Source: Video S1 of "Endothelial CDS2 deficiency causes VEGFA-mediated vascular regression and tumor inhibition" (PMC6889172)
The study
The authors use zebrafish and mice lacking CDS2, an enzyme needed to recycle phosphoinositides, and test how endothelial cells without it respond to the growth factor VEGFA.

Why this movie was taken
It is a live recording of trunk vessels in a cds2 mutant zebrafish embryo made to over-express vegfa, from a heat-shock-inducible transgene (typically 37 °C for 1 h at 28-36 hours post fertilization; the exact time for this embryo is not stated). Endothelial cells carry fli1a:eGFP (green). Single panel: thin intersegmental vessels (ISVs) extend upward (dorsally) from the horizontal axial vessels. The embryo was anaesthetised, mounted in agarose and imaged by confocal microscopy from 52 to 72 hours post fertilization, one frame every 12 min, played at 10 frames/s. The printed clock starts at 00:00:00 and reads 20:00:00 at the end (hours:minutes:seconds). Scale bar 50 µm. No control embryo is shown in this movie.

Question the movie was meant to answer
How do the ISVs and their endothelial cells, and the axial vessels, behave over time in a cds2 mutant with raised vegfa?

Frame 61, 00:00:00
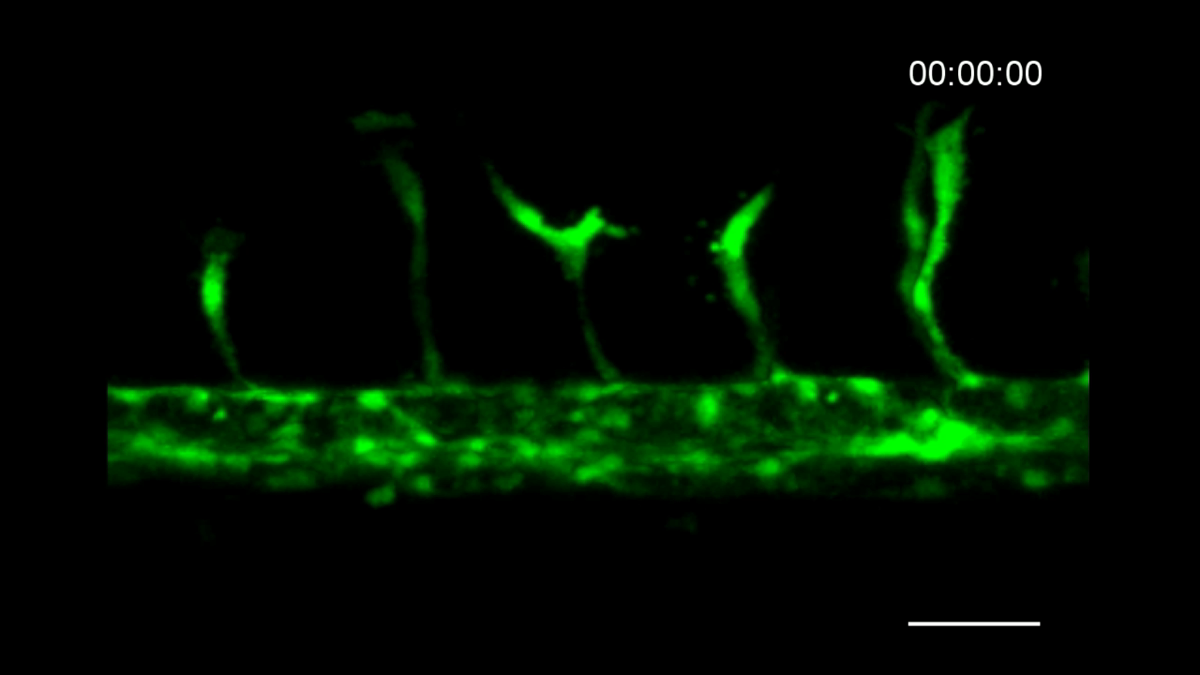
Endothelial cells here build the trunk circulation of a zebrafish embryo: the axial vessels (dorsal aorta above the cardinal vein) and the ISVs that sprout from them between the somites. In wild-type embryos, tip cells lead these sprouts dorsally, stalk cells follow, and by about 1.5 days neighbouring ISVs have joined into the dorsal longitudinal anastomotic vessel (DLAV). VEGFA drives this through VEGFR2 and PLCγ, which splits PIP2 into IP3 and diacylglycerol. CDS2 makes CDP-diacylglycerol, the precursor for resynthesising phosphoinositides. Extra vegfa in a cds2 mutant therefore asks what endothelial cells do when a growth signal spends a lipid they cannot readily replace.

At 52 hours, the ISV network is already incomplete. fli1a:eGFP shows separate vessels of unequal height and no continuous DLAV. One ISV ends as a short stump-like process, one forks partway up on a thin stalk, and another thins dorsally near a detached fragment. Small GFP-positive particles beside a short ISV are probably shed endothelial debris, though one frame cannot show their origin. The tallest site has two closely apposed strands. The axial endothelium, by contrast, is continuous. Stalled growth and retraction of once-longer vessels would look alike here; only time can separate them.

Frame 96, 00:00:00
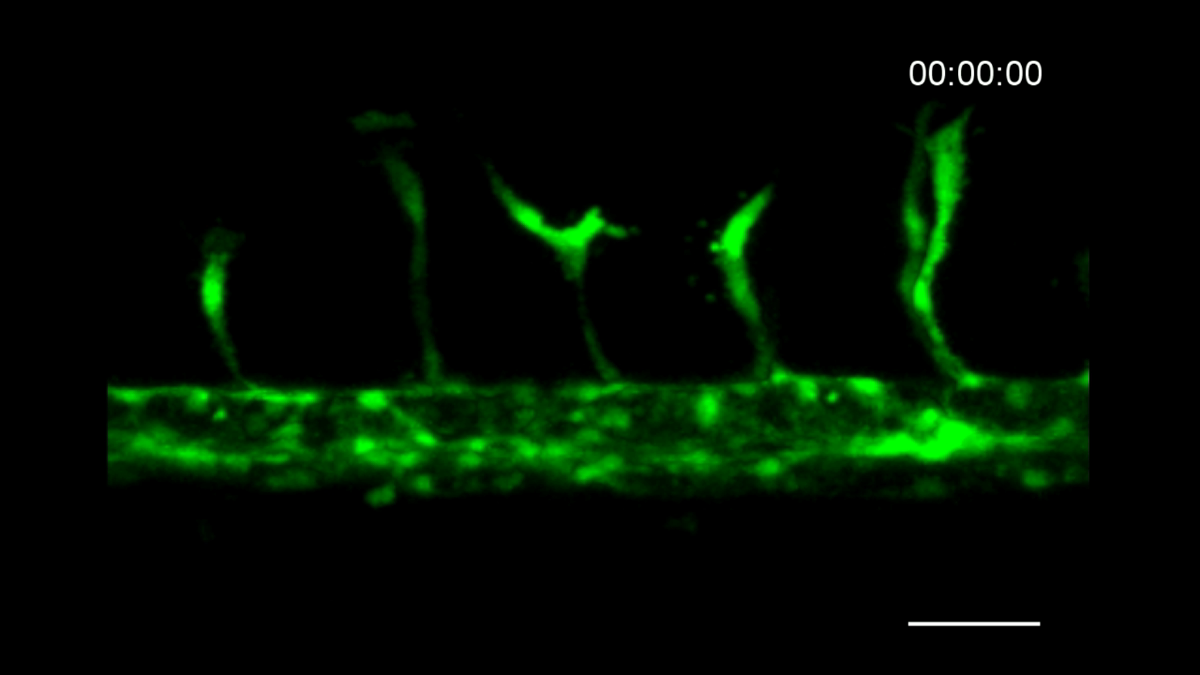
The endothelium has not changed, because no developmental time has passed: the clock is still at 00:00:00 and every ISV, fragment and axial cell is as before. This pause can't be read as stability of the vessels.

It does give a baseline. The authors measure the thin, dim ISV below the detached fragment at 88 µm above the dorsal edge of the axial vessels, and the ISV flanked by particles at 73 µm. These are heights, so a vessel could bend or lean and lose height without losing cells. The detached fragment sits roughly 10 µm above the 88 µm tip, near the height of the tallest ISV. It could be endothelium cut off from a vessel that once reached further, or an unrelated fli1a-positive cell lying between the vessels; only its later movement can tell these apart.

If migration or proliferation has merely stalled, these heights should hold; if endothelial cells are withdrawing toward the axial vessels, they should fall.

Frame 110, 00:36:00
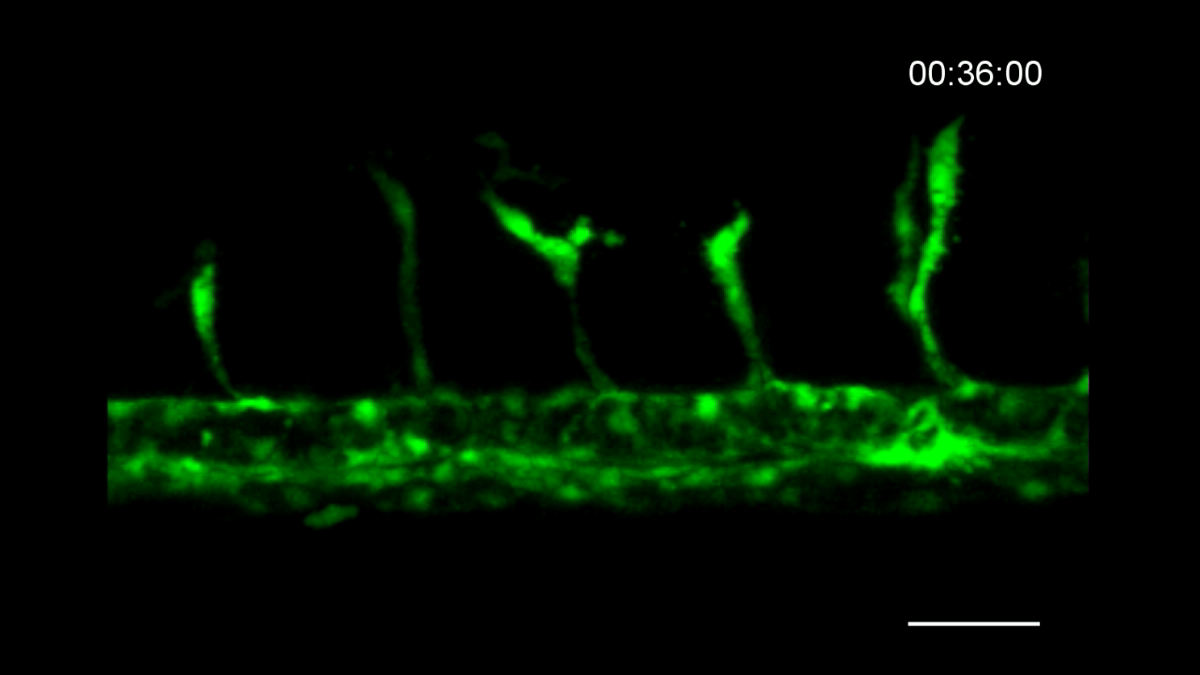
The endothelium is starting to withdraw in some ISVs rather than simply stalling. Relative to the axial vessels, the ISV flanked by particles has lost roughly 6 µm, its pointed tip becoming blunt after the first 12 minutes. The forked ISV's longer arm is also lower, and its other arm has broken into beads. The weaker strand of the tallest pair has shortened, while its partner keeps its height. The shortest ISV's body holds its height as its faint cap narrows.

The detached fragment turns out to be a motile cell, not severed endothelium. It lies across the dim ISV's tip at 00:12, is above the forked ISV by 00:24 and has become a drawn-out, dim strand there by 00:36, moving about 2 µm/min while the dim ISV keeps nearly its full height. It therefore says nothing about how far that ISV once reached.

Probably, protrusions and adhesions are failing as PIP2 resupply falls short, but no lipid is measured here. The axial endothelium stays continuous. Its altered texture hints at a small focus shift, so faint losses need confirmation.

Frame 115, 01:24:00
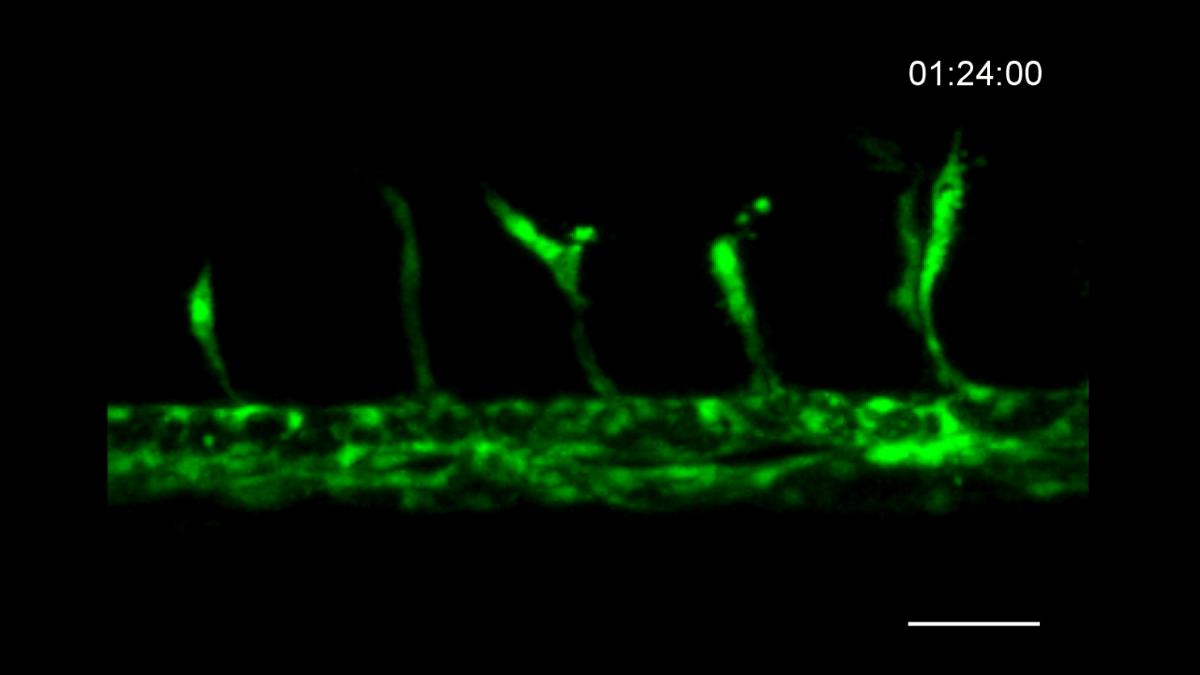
The endothelium at the tip of the particle-flanked ISV is pinching off instead of being drawn back into the vessel. Its distal end narrows to a neck, becomes a separate bead by 01:12, and by 01:24 has split into beads joined to the vessel by only a faint trace of GFP. The outer bead stays near the old tip height, while the intact vessel now ends near 60 µm. This supports an endothelial origin for the earlier particles, and fits a failing membrane or cytoskeleton, or cell death; GFP cannot say which.

The fork's outermost bead disappears, the weaker tall strand and the dim ISV shorten further, and the tallest strand now thins at its tip. The shortest ISV loses its faint cap by 00:48, but its body holds near 52 µm. The axial endothelium remodels but stays continuous.

The motile cell continues past two ISVs to the tallest pair at about 3 µm/min, too fast for sprouting, so it is probably a fli1a-positive macrophage-like cell. It passes the particle-flanked ISV around the time its tip beads, but no contact or uptake is visible.

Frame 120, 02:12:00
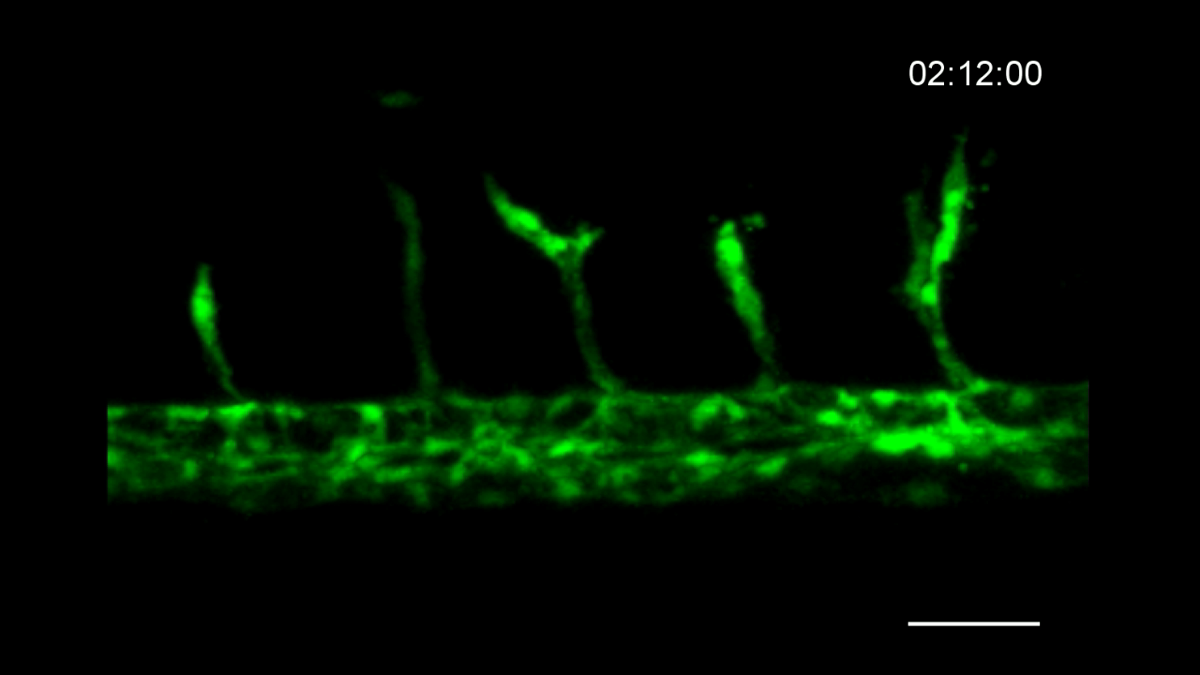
Endothelial withdrawal pauses here: no ISV clearly loses height, and some damaged ends are partly rebuilt. At the particle-flanked ISV the beads come back down to the tip by 01:36 and a GFP-filled neck joins them at 02:00; it thins again to a faint link by 02:12, leaving the vessel about 4 µm taller than at 01:24. The pinch-off was therefore not a clean, final loss; a thin tether probably persisted, and the tip may still protrude actively. The forked ISV's beaded arm becomes continuous and its stalk fills in, so endothelial cytoplasm is probably being redistributed.

The tallest pair destabilises differently. Its stronger strand keeps its height, but by 02:00 its GFP-rich part has split into an upper segment and a small rounded body where the strands meet, with only a dim link between. Contraction or breakage is likelier than division, since the body is only about 6 µm wide and no sister cells appear. Particles persist beside its tip.

The migrating cell leaves the tallest pair after 01:36. The faint body later above the dim ISV is probably another motile cell.

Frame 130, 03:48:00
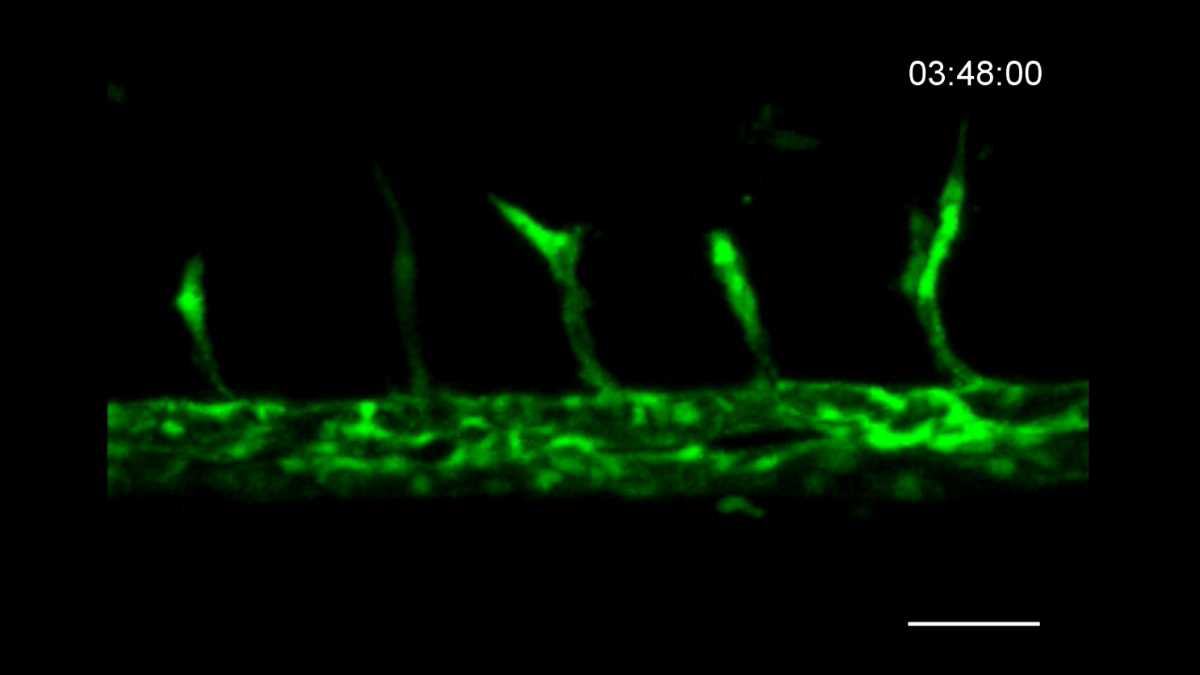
Retraction resumes in some ISVs while others push out fine processes, so endothelial cells are losing ground but can still protrude. The particle-flanked ISV keeps touching and losing its beads until about 03:12; by 03:36 they have separated for good and dwindle to one faint particle, leaving the vessel roughly 5 µm lower with a thinner base. The forked ISV's longer arm drops about 7 µm and its other arm shrinks to a stub, while GFP stays concentrated at the junction, suggesting cytoplasm drawn inward. The dim ISV instead regains about 5 µm through a thin filament, mostly after 03:24, and the tallest strand narrows to a spike that reaches higher as its weaker neighbour shortens. Thin dorsal tips could be protrusions or stretched remnants.

The tallest strand's split body rejoins by 02:36, so the earlier division of its GFP-rich part was reversible. At 03:00 a motile cell crosses its tip, briefly resembling a DLAV connection, then moves on above the particle-flanked ISV. Its route doesn't show it engulfing debris. The axial endothelium rearranges around a widening dark gap (lumen or inter-vessel space) but persists.

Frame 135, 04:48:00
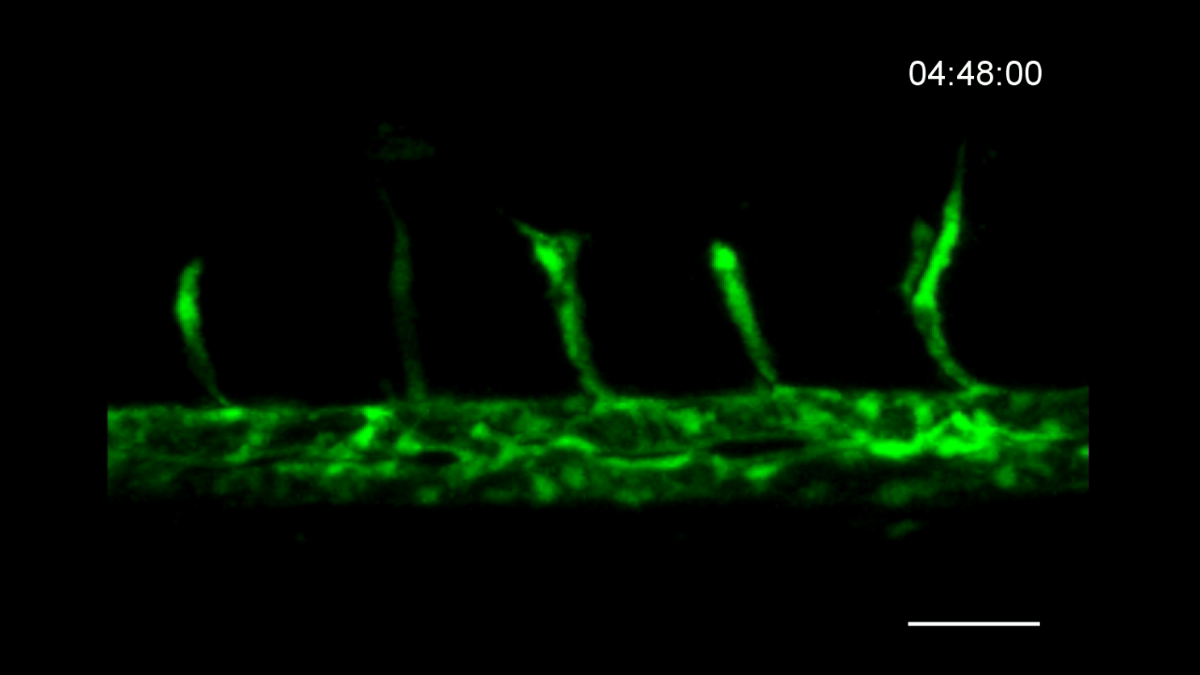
Endothelial cells are now withdrawing their thin dorsal tips, mostly without shedding new fragments. The tallest strand's spike falls roughly 8 µm relative to the axial vessels, mainly around 04:12-04:24. The dim ISV loses its recent gain by 04:12, so that extension was short-lived. The forked ISV's long arm shrinks more steadily: its GFP-rich part moves toward the junction, leaving a faint filament, as the stalk brightens and fills in. This resembles a cell pulling its body back and leaving a retraction fibre, probably through contractility outlasting tip adhesion, though neither is measured.

The particle-flanked ISV shortens only slightly as GFP evens out along it, and its last particle fades. The shortest ISV holds its height while its bulge smooths into a spindle. Loss of reach is therefore not simply loss of endothelium.

The motile cell passes from above the particle-flanked ISV to above the dim one at about 2.5 µm/min, without halting either retraction. The axial endothelium stays continuous, and its dark gap no longer widens.

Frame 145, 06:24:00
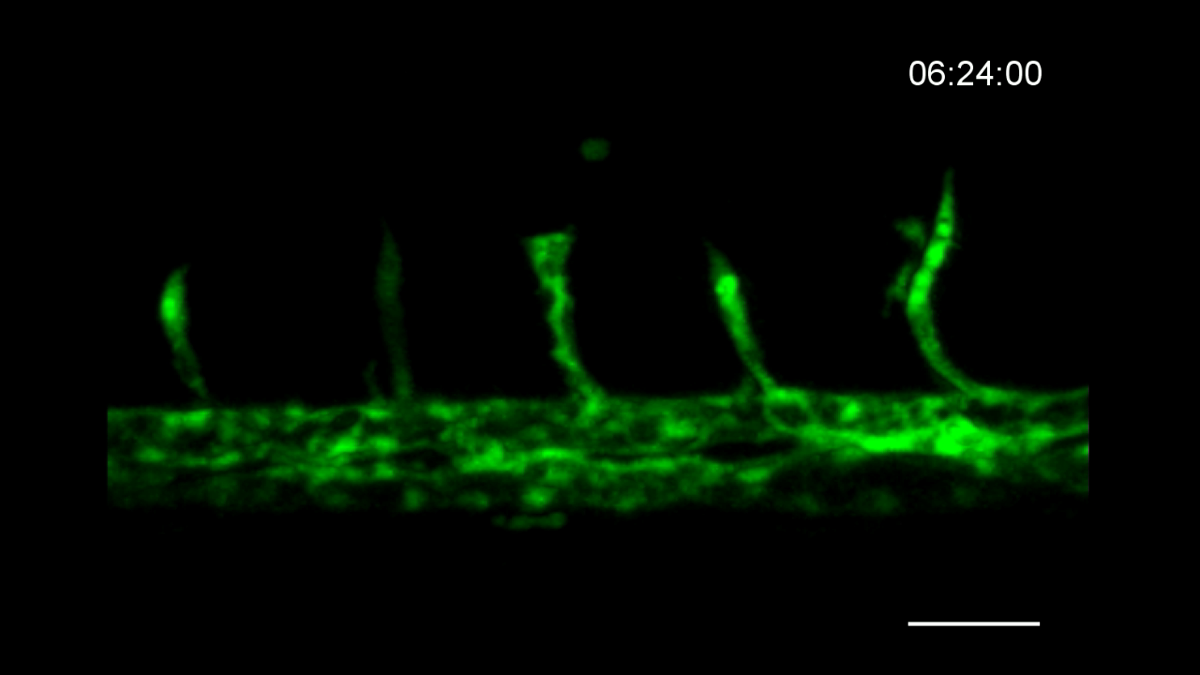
Endothelial cells keep withdrawing dorsally, but a retracting vessel can still send out a new process. The particle-flanked ISV's GFP-rich body sinks roughly 10 µm; then, by 06:00, a faint spike extends from it to about the old tip height and is still there, shorter, at 06:24. Tip protrusion therefore still works while the cell bodies fail to follow. Whether VEGFA drives it is unclear, since raised vegfaa lowers endothelial phospho-ERK in Cds2-deficient embryos (PMC7058007). Small dorsal buds also appear beside ISV bases, the clearer one next to the dim ISV, though whether they are new sprouts is uncertain.

Elsewhere, loss dominates. The forked ISV's long arm is withdrawn by about 05:00, leaving a flat-topped crown on a wavy stalk. The dim ISV keeps its thin filament until 05:24, then draws it in by 06:00, losing about 14 µm, while its thicker body barely moves. The tallest strand loses roughly 8 µm more gradually, becoming beaded. Its weaker partner breaks into two ragged pieces, so fragmentation accompanies retraction. The shortest ISV nearly holds.

The motile cell turns back, slows near the forked ISV and rounds up. The axial endothelium remodels but remains continuous.

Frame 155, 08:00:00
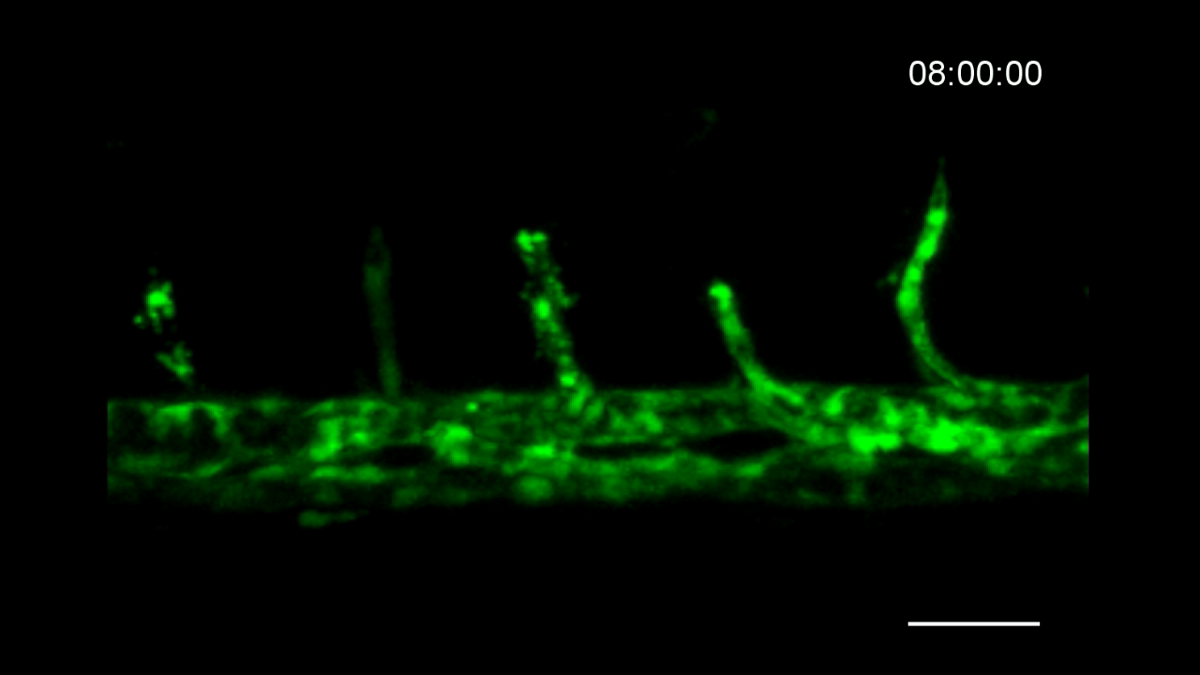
Two ISVs switch from withdrawing to breaking up in place. The shortest ISV, which had held its height so long, turns ragged by 06:48 and by 07:12 has broken into two granular clusters. The forked ISV follows: its crown clumps, its stalk becomes rough-edged, and by 07:36 it is a row of bright clumps and particles at nearly the old height, still joined by dimmer GFP. This resembles apoptotic blebbing and fragmentation, though no death marker is present. Failing PI3K survival signalling is plausible: VEGFA depletes PIP2 and PIP3 in CDS2-deficient human endothelial cells, yet CDS2 knockdown alone did not kill them (PMC7058007). Phototoxicity can't be excluded without a control. Height alone therefore overstated the shortest ISV's stability.

The particle-flanked ISV still retracts: its spike is gone by 07:36 and its tip compacts into a bright knob. The tallest strand holds while its weaker partner dwindles to a remnant. The bud beside the dim ISV disappears, so it made no lasting sprout. Dark gaps lengthen within the axial endothelium, but it stays continuous, so the collapse is selective for ISVs.

